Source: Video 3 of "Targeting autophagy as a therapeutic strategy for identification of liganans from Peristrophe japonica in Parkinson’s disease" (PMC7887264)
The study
The authors isolate compounds called justicidins A, B and C from the medicinal plant Peristrophe japonica and test them in cell, worm and rat models of Parkinson's disease, with a focus on autophagy, the process by which cells digest their own damaged parts and proteins.

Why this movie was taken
It is part of the worm tests. The animals are C. elegans of strain NL5901, which make human alpha-synuclein tagged with YFP in the body wall muscle. The view appears to be plain transmitted light, with worms dark on a pale background, so the YFP is not seen. Two panels sit side by side, each with one worm visible in the first and last frames: left, labelled Ctrl (presumably NL5901 without the compound); right, labelled JA (treated with justicidin A). The movie is described as real-time. Dose, treatment length, worm age, frame interval and scale are not given, and no clock or scale bar is seen in the first and last frames.

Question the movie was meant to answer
How do worms of this strain move with and without justicidin A, and is there any difference between the two?

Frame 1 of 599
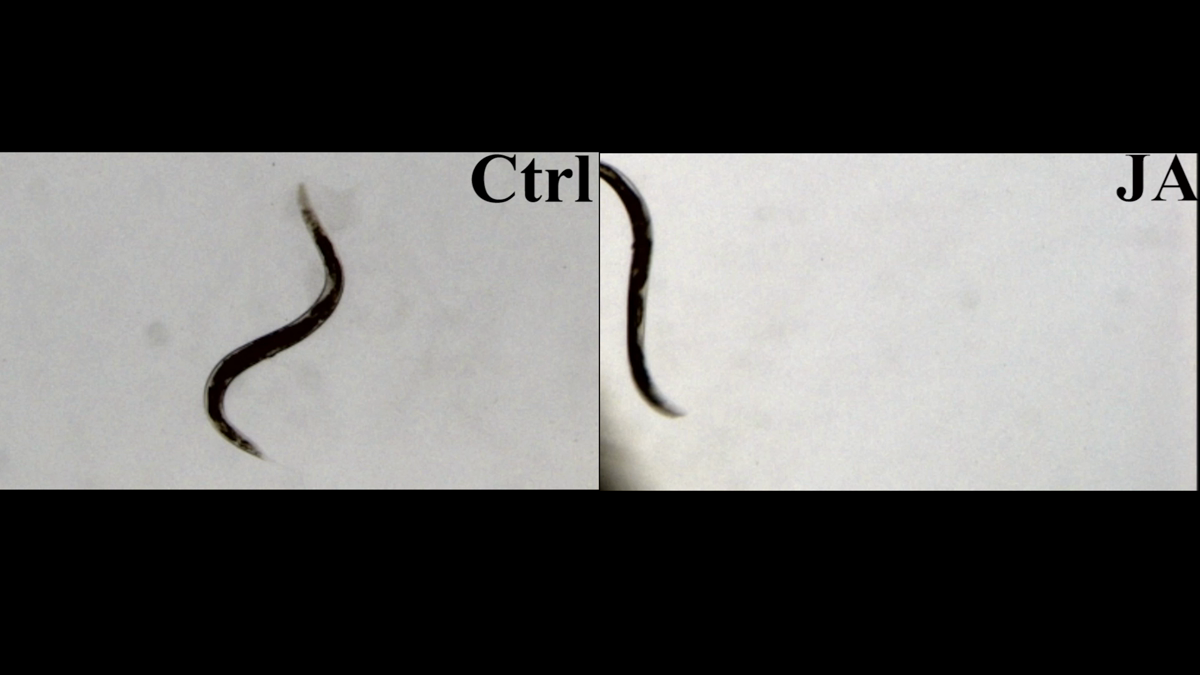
Each worm moves by bending its body wall muscle, which runs in dorsal and ventral strips beneath the cuticle. Excitatory cholinergic motor neurons contract one side while GABAergic neurons relax the opposite side. Stretch feedback passes each bend along the body, and dopamine tunes the speed. In NL5901, these muscles carry human alpha-synuclein-YFP, which is known to aggregate with age. The experiment asks whether justicidin A changes movement, possibly by promoting autophagic clearance. Movement is an indirect readout, because muscle, neurons, arousal and general health all shape it, and the protein itself cannot be seen here.

The control worm holds an S-shaped posture with opposing bends, so its muscle is shortened on alternate sides along the body. Its dense gut and germline contents block the light inside a clear body wall. The paler, blunter end is probably the head, where the pharynx replaces the dark intestine, and the finely tapered end the tail. A small midbody bump could be the vulva, which would make this an adult hermaphrodite.

The JA worm also holds opposing curves, apparently shallower, but part of its body lies outside the field. One posture cannot reveal speed or bending rate, so no difference can be claimed yet.

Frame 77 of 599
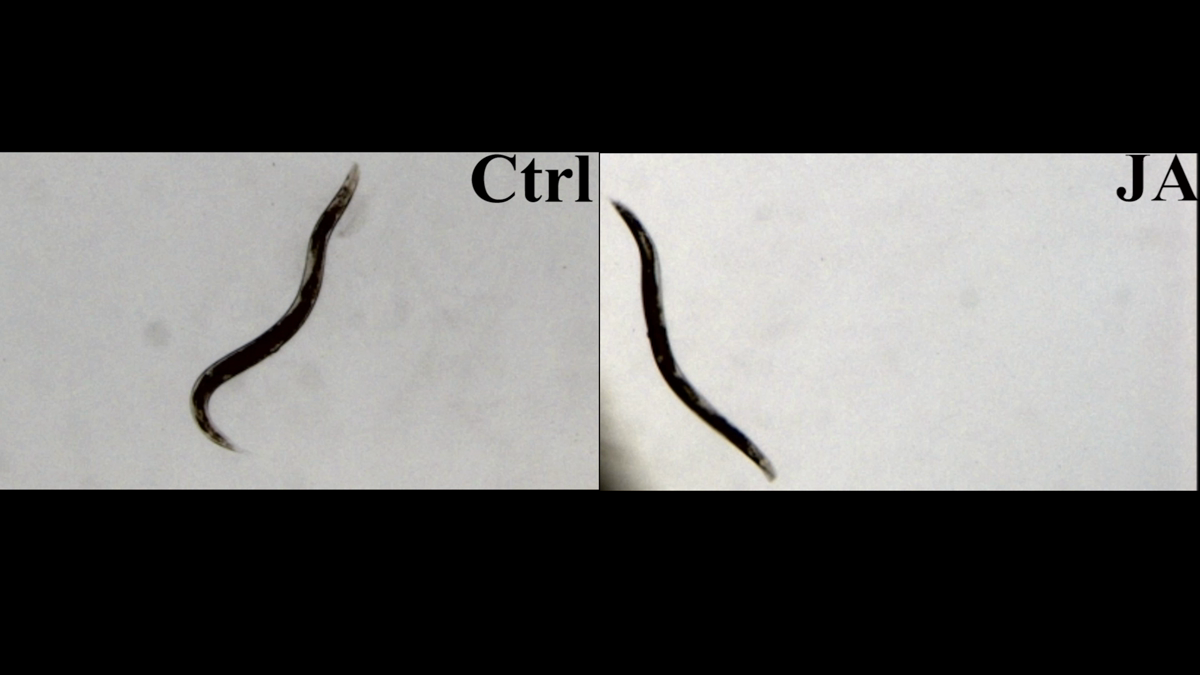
The JA worm is bending its whole visible body in repeated strokes, while the control worm mainly moves its front end and holds the rest of its posture. In the treated animal, opposing curves give way to a deep C, open up, and form the C again. One opening separates the two Cs, so the roughly 35 to 38 frames between them are a single stroke, with the C held for part of it. Such C-shaped bends are typical of swimming, where low resistance lengthens the body wave, so this worm's body wall muscles are contracting and relaxing together over long stretches.

The control's paler end, supporting its identity as the head, curls to one side, straightens and tips the other way, yet the posterior bend barely changes. Head muscles have partly separate motor control, so the head bends are probably not propagating well. Weak muscle, altered motor drive or a quiescent bout could explain this. The treated worm's shallower curves noted earlier were just one phase of its stroke. This difference involves single animals and cannot be assigned to alpha-synuclein clearance.

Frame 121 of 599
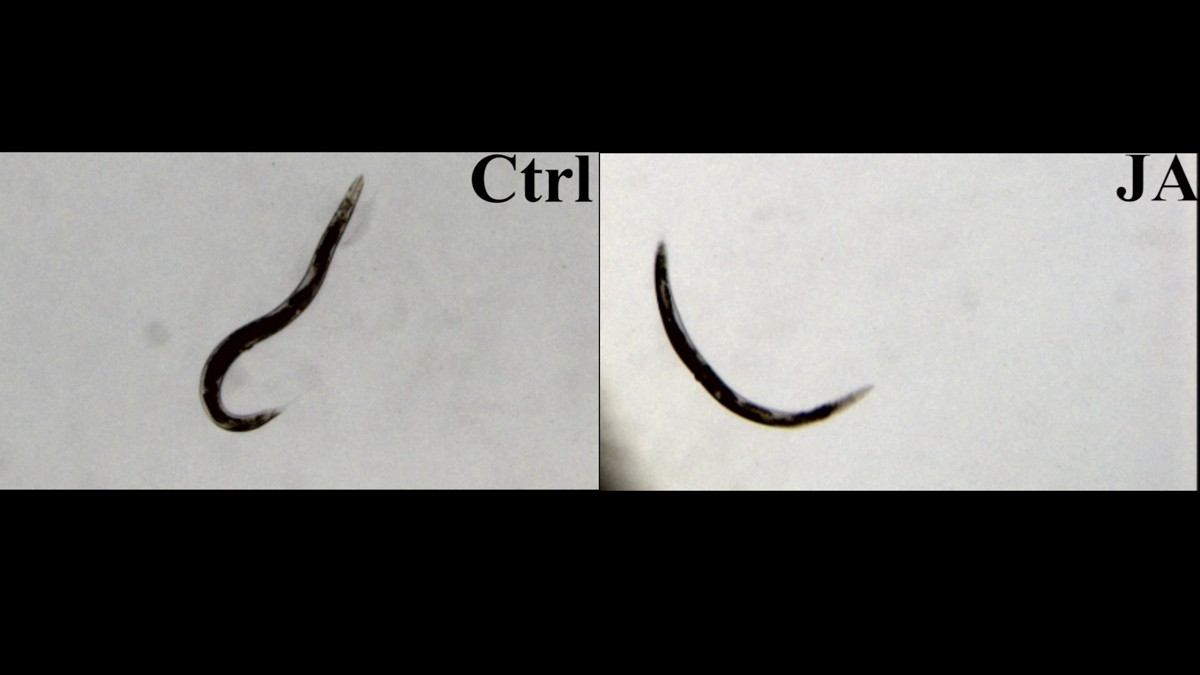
The JA worm swings its body from a bend on one side to a bend on the other and back, so opposite muscle strips are taking turns. A small bump at midbody, possibly the vulva, lies on the inside of one bend and the outside of the next. If it is the vulva, ventral muscle shortens in the first bend and dorsal muscle in the second, as expected when cholinergic excitation on one side is paired with GABAergic relaxation of the other. Similar postures now return about every 20 to 23 frames, so its strokes have become quicker, mainly because it no longer holds the C.

The control's head curls over, holds briefly and straightens. Its posterior bend then tightens into a hook, while the midbody hardly moves. That posterior muscle can therefore still contract. The hook tightens in the rear and its front edge spreads toward the head, so it is not a wave arriving from the front. It is either local rear activity or the start of a tail-to-head bend, and low motor drive remains as plausible as muscle damage.

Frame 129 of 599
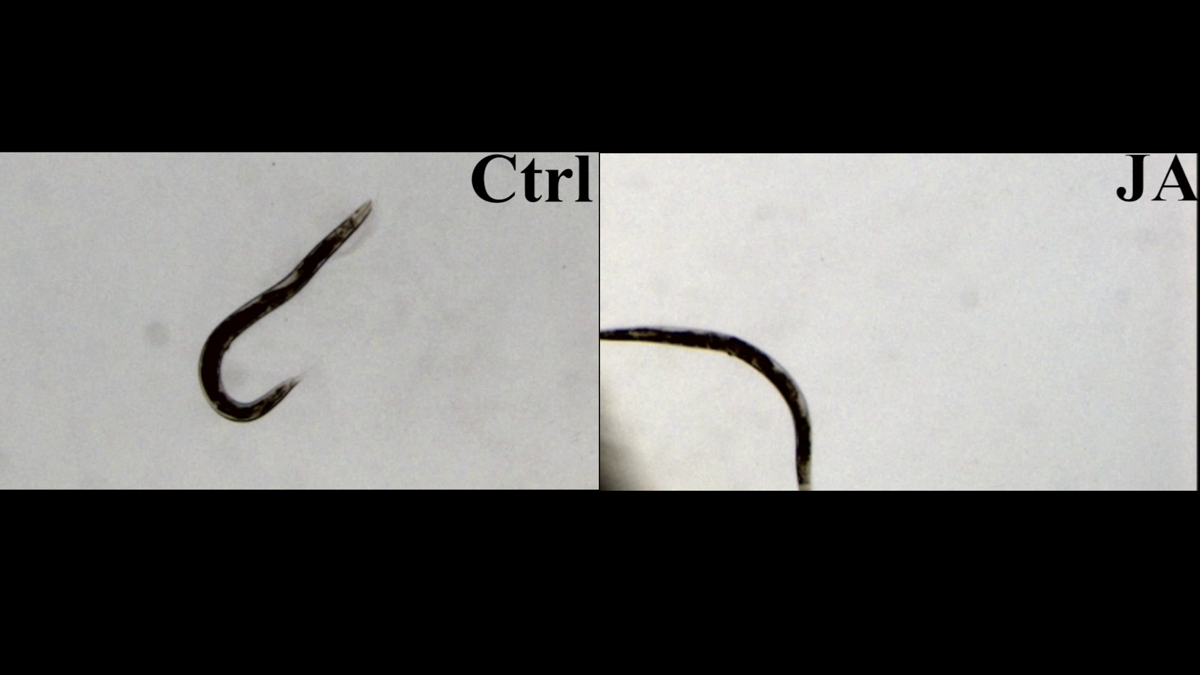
The JA worm reverses its bend in a wave that travels along the body, so its motor circuit is coordinating one muscle segment after the next. The pale end flips first, an opposite bend follows behind it, and the midbody then curves the other way while the far end straightens. Bends run head to tail in forward swimming, so the pale, leading end is probably the head. The midbody bump goes from the outside of the curve to the inside, so muscle on its side, ventral if it is the vulva, now shortens. This near half-stroke in about eight frames fits the 22-frame recurrence as roughly one cycle; repeated frames limit the timing to within a few frames.

The control's posterior hook stays about as tight but creeps toward the head, as the body ahead of it straightens and is drawn into it. Its muscle is still contracting, but far more slowly. A bend that moves headward suggests rear segments are leading, as in backward movement, though the shift is small so far.

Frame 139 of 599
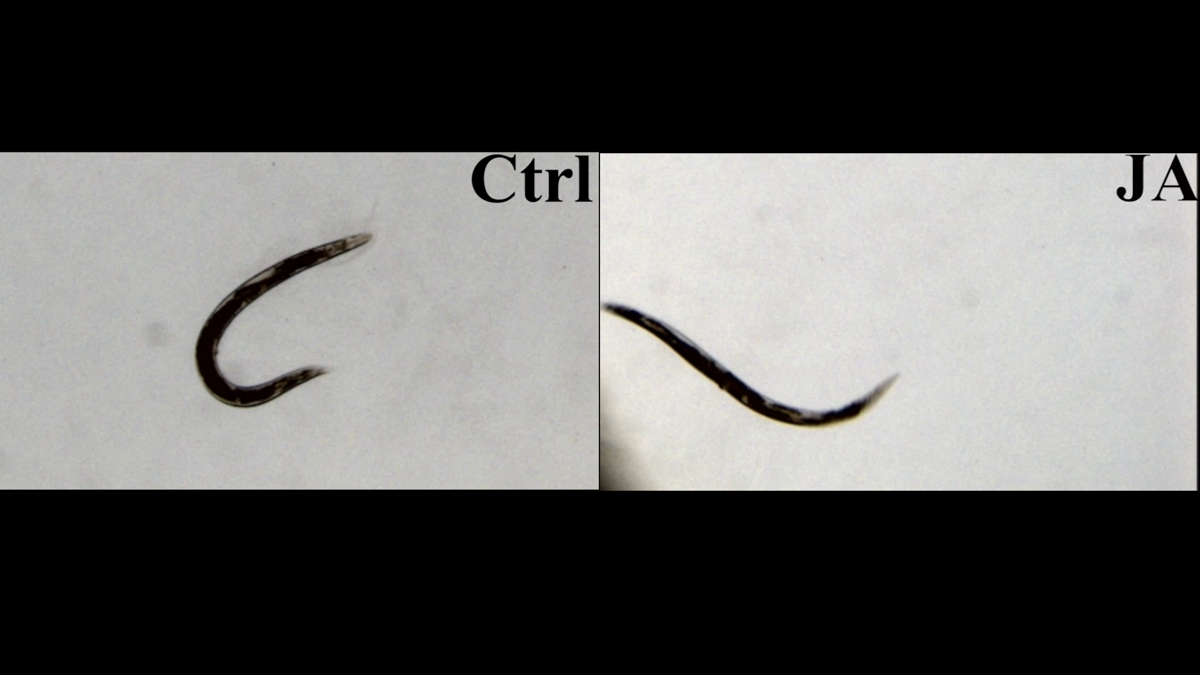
The JA worm starts the return stroke, with muscle at its pale, leading end switching sides before muscle at midbody. That end swings out and curls the opposite way, while the older bend shifts toward the other end and flattens. The midbody bump, on the inside of the curve at first, now lies on a nearly straight stretch, so muscle on its side is probably relaxing as contraction on the opposite side spreads toward it. This again fits a roughly 22-frame stroke. The leading end looks tapered here, probably because it is blurred by its own swing, and the order of switching still fits a head-to-tail, forward wave.

The control worm's hook opens into a broader C as the bend travels on toward the head and takes in the front half. Muscle along much of its body can therefore act together, which weakens the idea of a local tail contraction. The extreme tail is just beginning to bend the other way. New bends that start at the tail and move headward point to slow backward movement, though a passive swing of the tail tip is still possible.

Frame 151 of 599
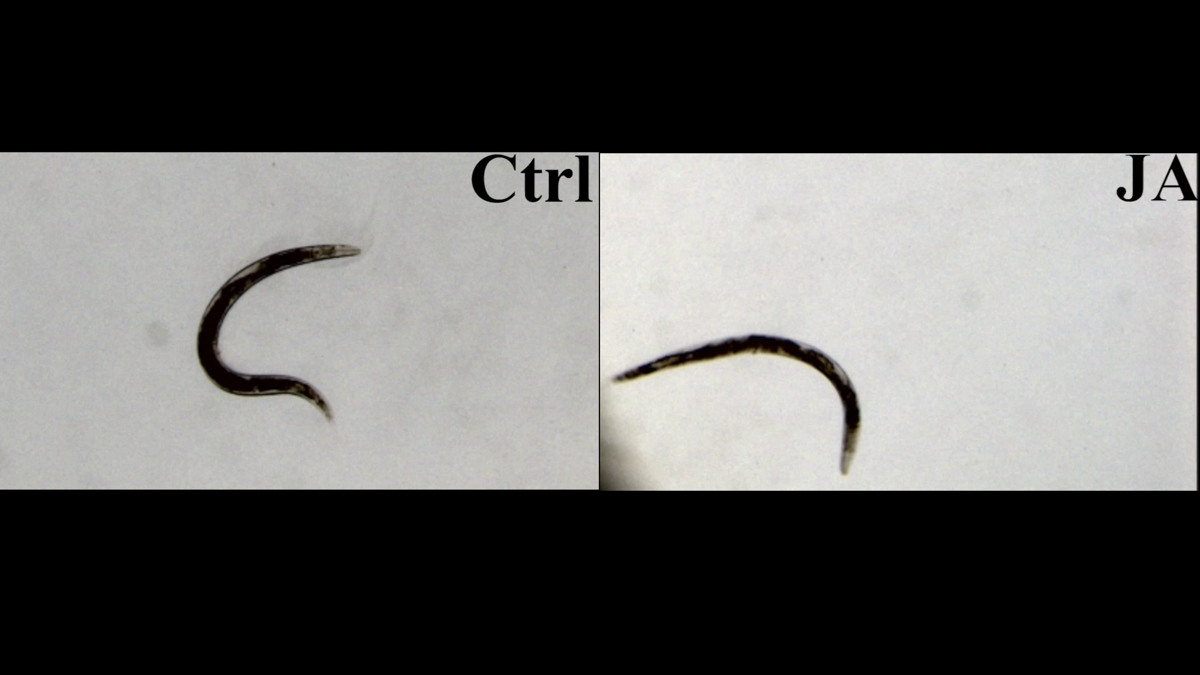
The JA worm completes the return half of its stroke as a new bend starts at its probable head and runs along the body. The head flips first, the opposite bend then reaches midbody, and the tail straightens last, turning a broad U into an inverted C in about ten frames. The midbody bump moves from the outside to the inside of the curve, so muscle on its side is shortening again. It was last inside about 22 frames ago, which supports one cycle of that length. The leading end again looks pale and blunt, so it is probably the head and the wave forward swimming.

The control's tail swings outward and forms a clear opposite bend, while the main C keeps shifting toward the head. Rear muscle can therefore switch sides, and does so before the segments ahead of it. This makes a mere tail flick less likely and slow backward movement more likely, in which bends start at the tail and run headward.

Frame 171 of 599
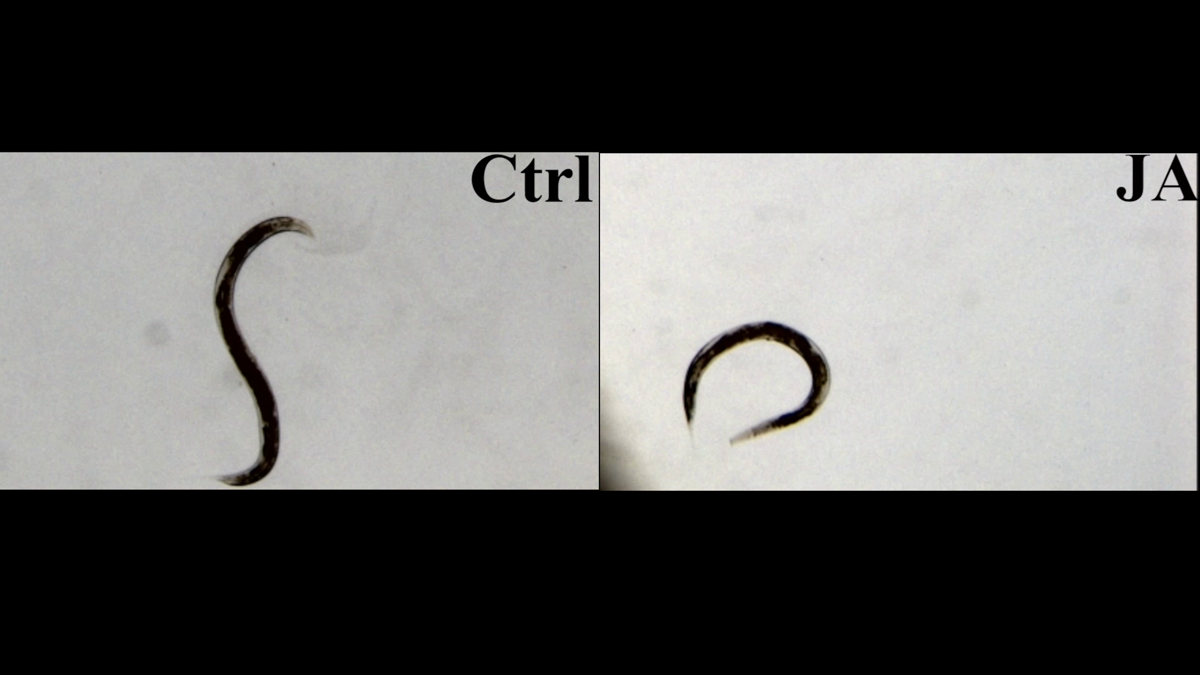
The control worm now carries a new bend from its tail to midbody, so its motor circuit can link neighbouring muscle segments. The opposite bend that began in the tail grows and spreads, while the older C retreats toward the other end, leaving an S. That other end is pale and blunt with a round structure like the pharynx's terminal bulb, so it is the head. The wave therefore runs tail to head, and the body slides slightly tailward, as in backward movement, which is driven by A-type motor neurons (PMC5780044). The tail bend is as strong as any in this animal, so muscle there can shorten forcefully on both sides, which weakens a simple muscle-failure explanation. The wave is still slow.

The JA worm breaks its 22-frame rhythm. For 20 frames it keeps bending to the same side, first curling in its probable head and then drawing in the tail to form a near loop. The head is just starting to straighten. This could be a turn, perhaps omega-like, or a missed switch between muscle sides. Stroke rate alone therefore won't describe the difference.

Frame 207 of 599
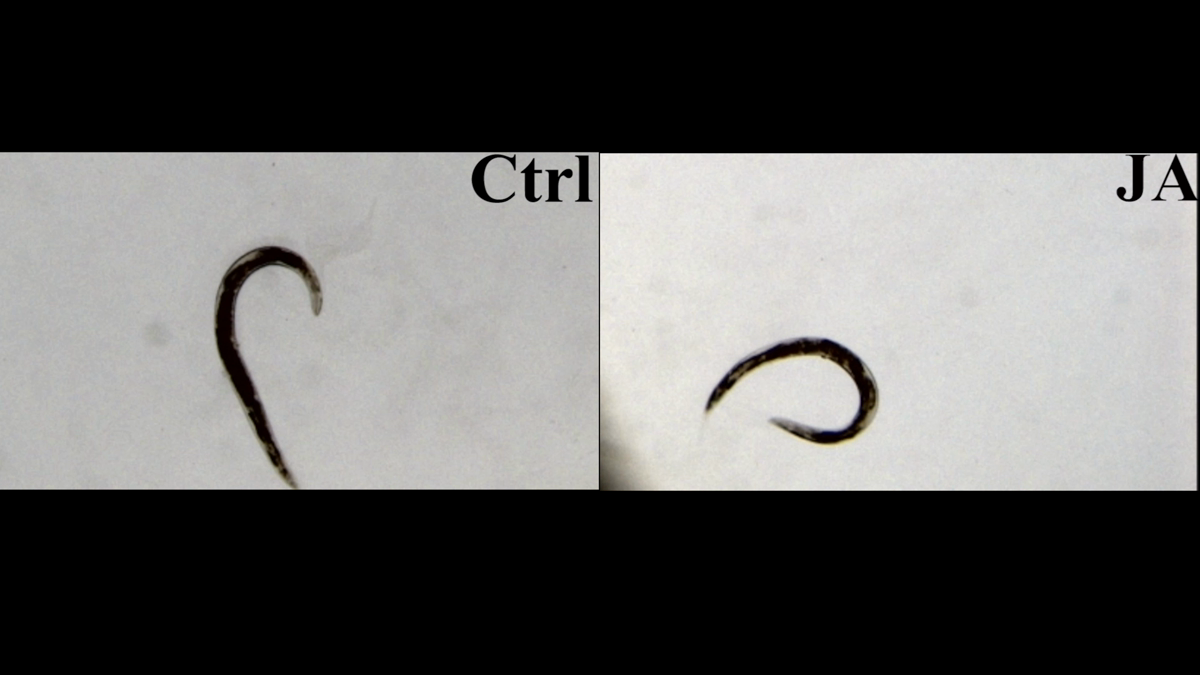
The JA worm swings out of its near loop and back into a deep bend on the same side, so its muscles can still switch sides after the pause. Its probable head reverses first, the opposite bend moves through midbody, and a new head bend forms before the older one leaves the tail. The midbody bump goes from inside the curve to outside and back, a full cycle within about 35 to 40 frames, longer than the earlier 22-frame rhythm. Posture then changes only slowly, another brief hold on the bump side. This weakens a lasting switching failure, and the worm's similar final orientation gives little support for an omega turn.

The control worm changes direction. The tail-to-head bend spreads a little further, until about frame 183. It then stops just ahead of midbody and runs back toward the tail, while the head hook deepens and broadens behind it. Backward drive therefore appears to give way to forward drive, in a gradual change of direction rather than a loss of coupling. The tail tip lies near the field edge here, so its last bend is only partly seen. The pace remains far slower than in the JA worm.

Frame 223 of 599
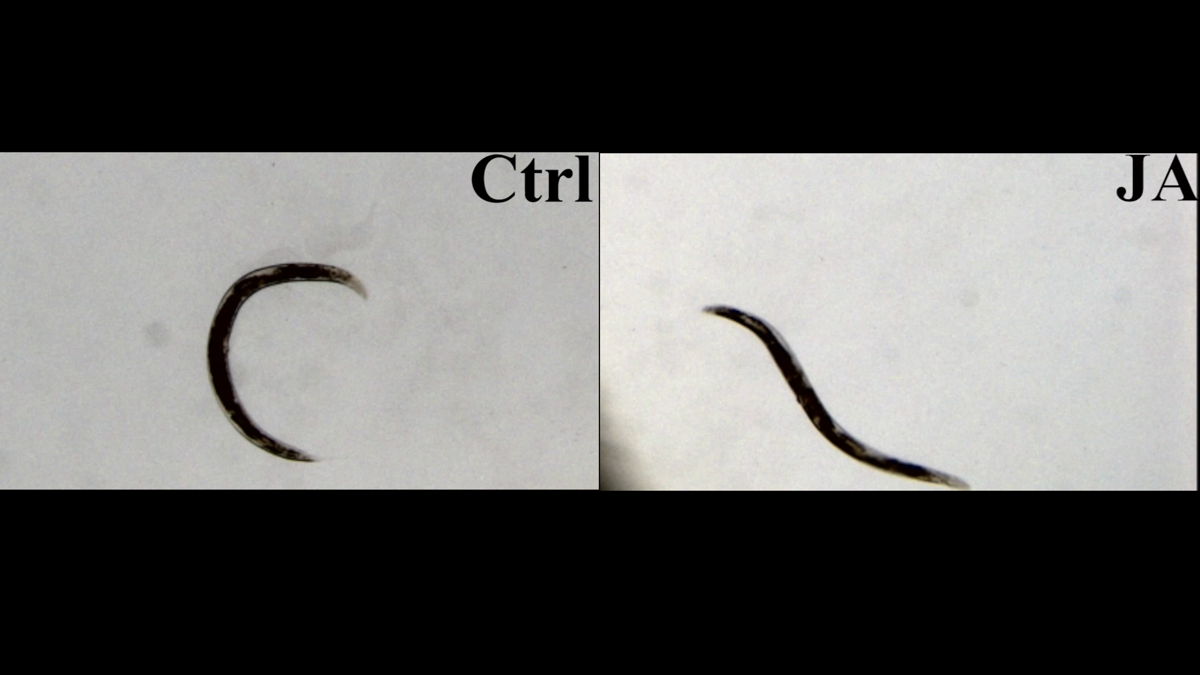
The JA worm leaves its hold by starting a new opposite bend at the pale end, supporting that end as the head and the wave as forward swimming. The head unbends and swings outward while the older bend moves back and draws in the tail. The midbody then opens, leaving a shallow S with the new bend in front and the old one nearly gone from the tail. The midbody bump leaves the inside of the curve, so muscle on its side is probably relaxing as the other side takes over. The hold was therefore a pause before switching, not a failed switch.

The control's hook also moves, from its head toward its tail, so bends now propagate forward. The whole body joins one broad C on the side of its midbody bump, ventral if the bump is the vulva, and even the tail bends that way. The head opens only partly, without crossing to the other side. Starting the next reversal may therefore limit this worm more than passing the bend along. Both panels repeat images here, so brief stillness in either worm should not be read as a pause.

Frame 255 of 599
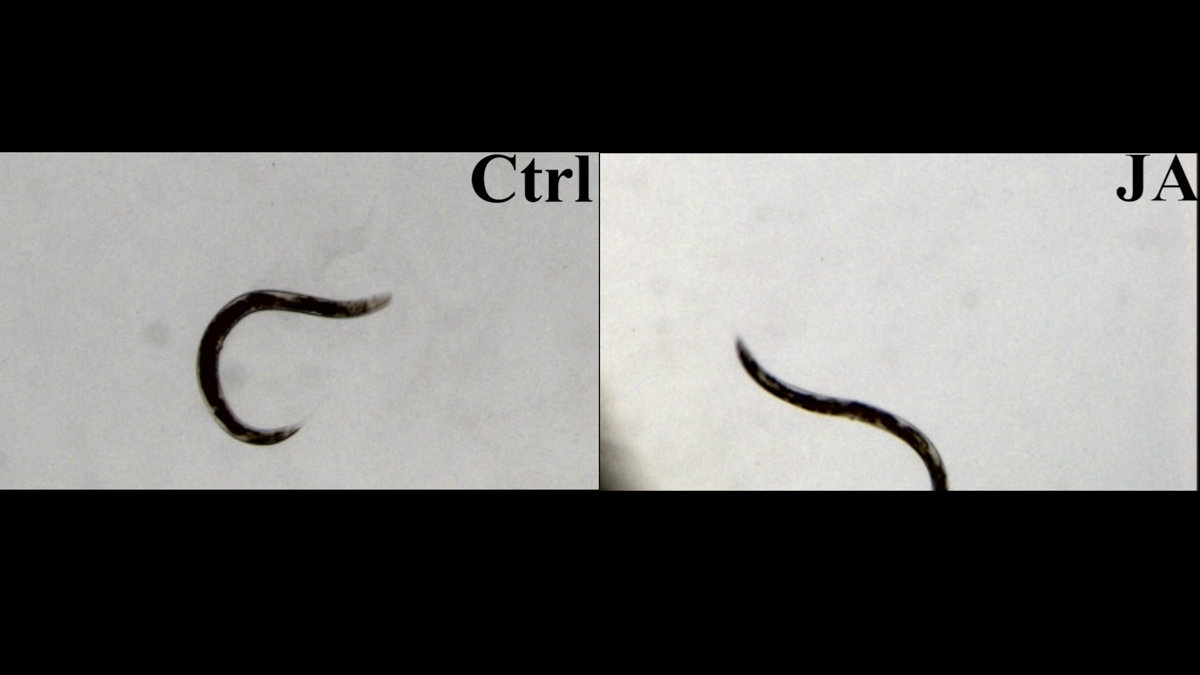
The JA worm completes a full swimming stroke, and its bends run away from the pale end, as in forward locomotion. A bend toward the bump side enters from that end, passes midbody and reaches the tapered tail, then an opposite bend follows. The bump goes from the inside of the arch to the outside, so muscle on its side probably shortens and then relaxes. A similar S returns after about 25 frames, close to the earlier rhythm. The head has left the field, so thrust is hard to judge.

The control coils almost into a ring. Its head curls deeper toward the bump side while the tail tightens inward, bringing the two ends close together around frames 235 to 246. Coming after a backward run, this resembles the reversal followed by a tight ventral turn that is known from escape behaviour (PMC3614513), if the bump is the vulva. The head then opens quickly and forms a shallow opposite bend, pointing only partly away from its earlier direction. Its head circuit can therefore start a reversal, which weakens my idea that initiation is the main limit. Whether this bend will pass down the body is not yet clear. Slow motor drive still fits.

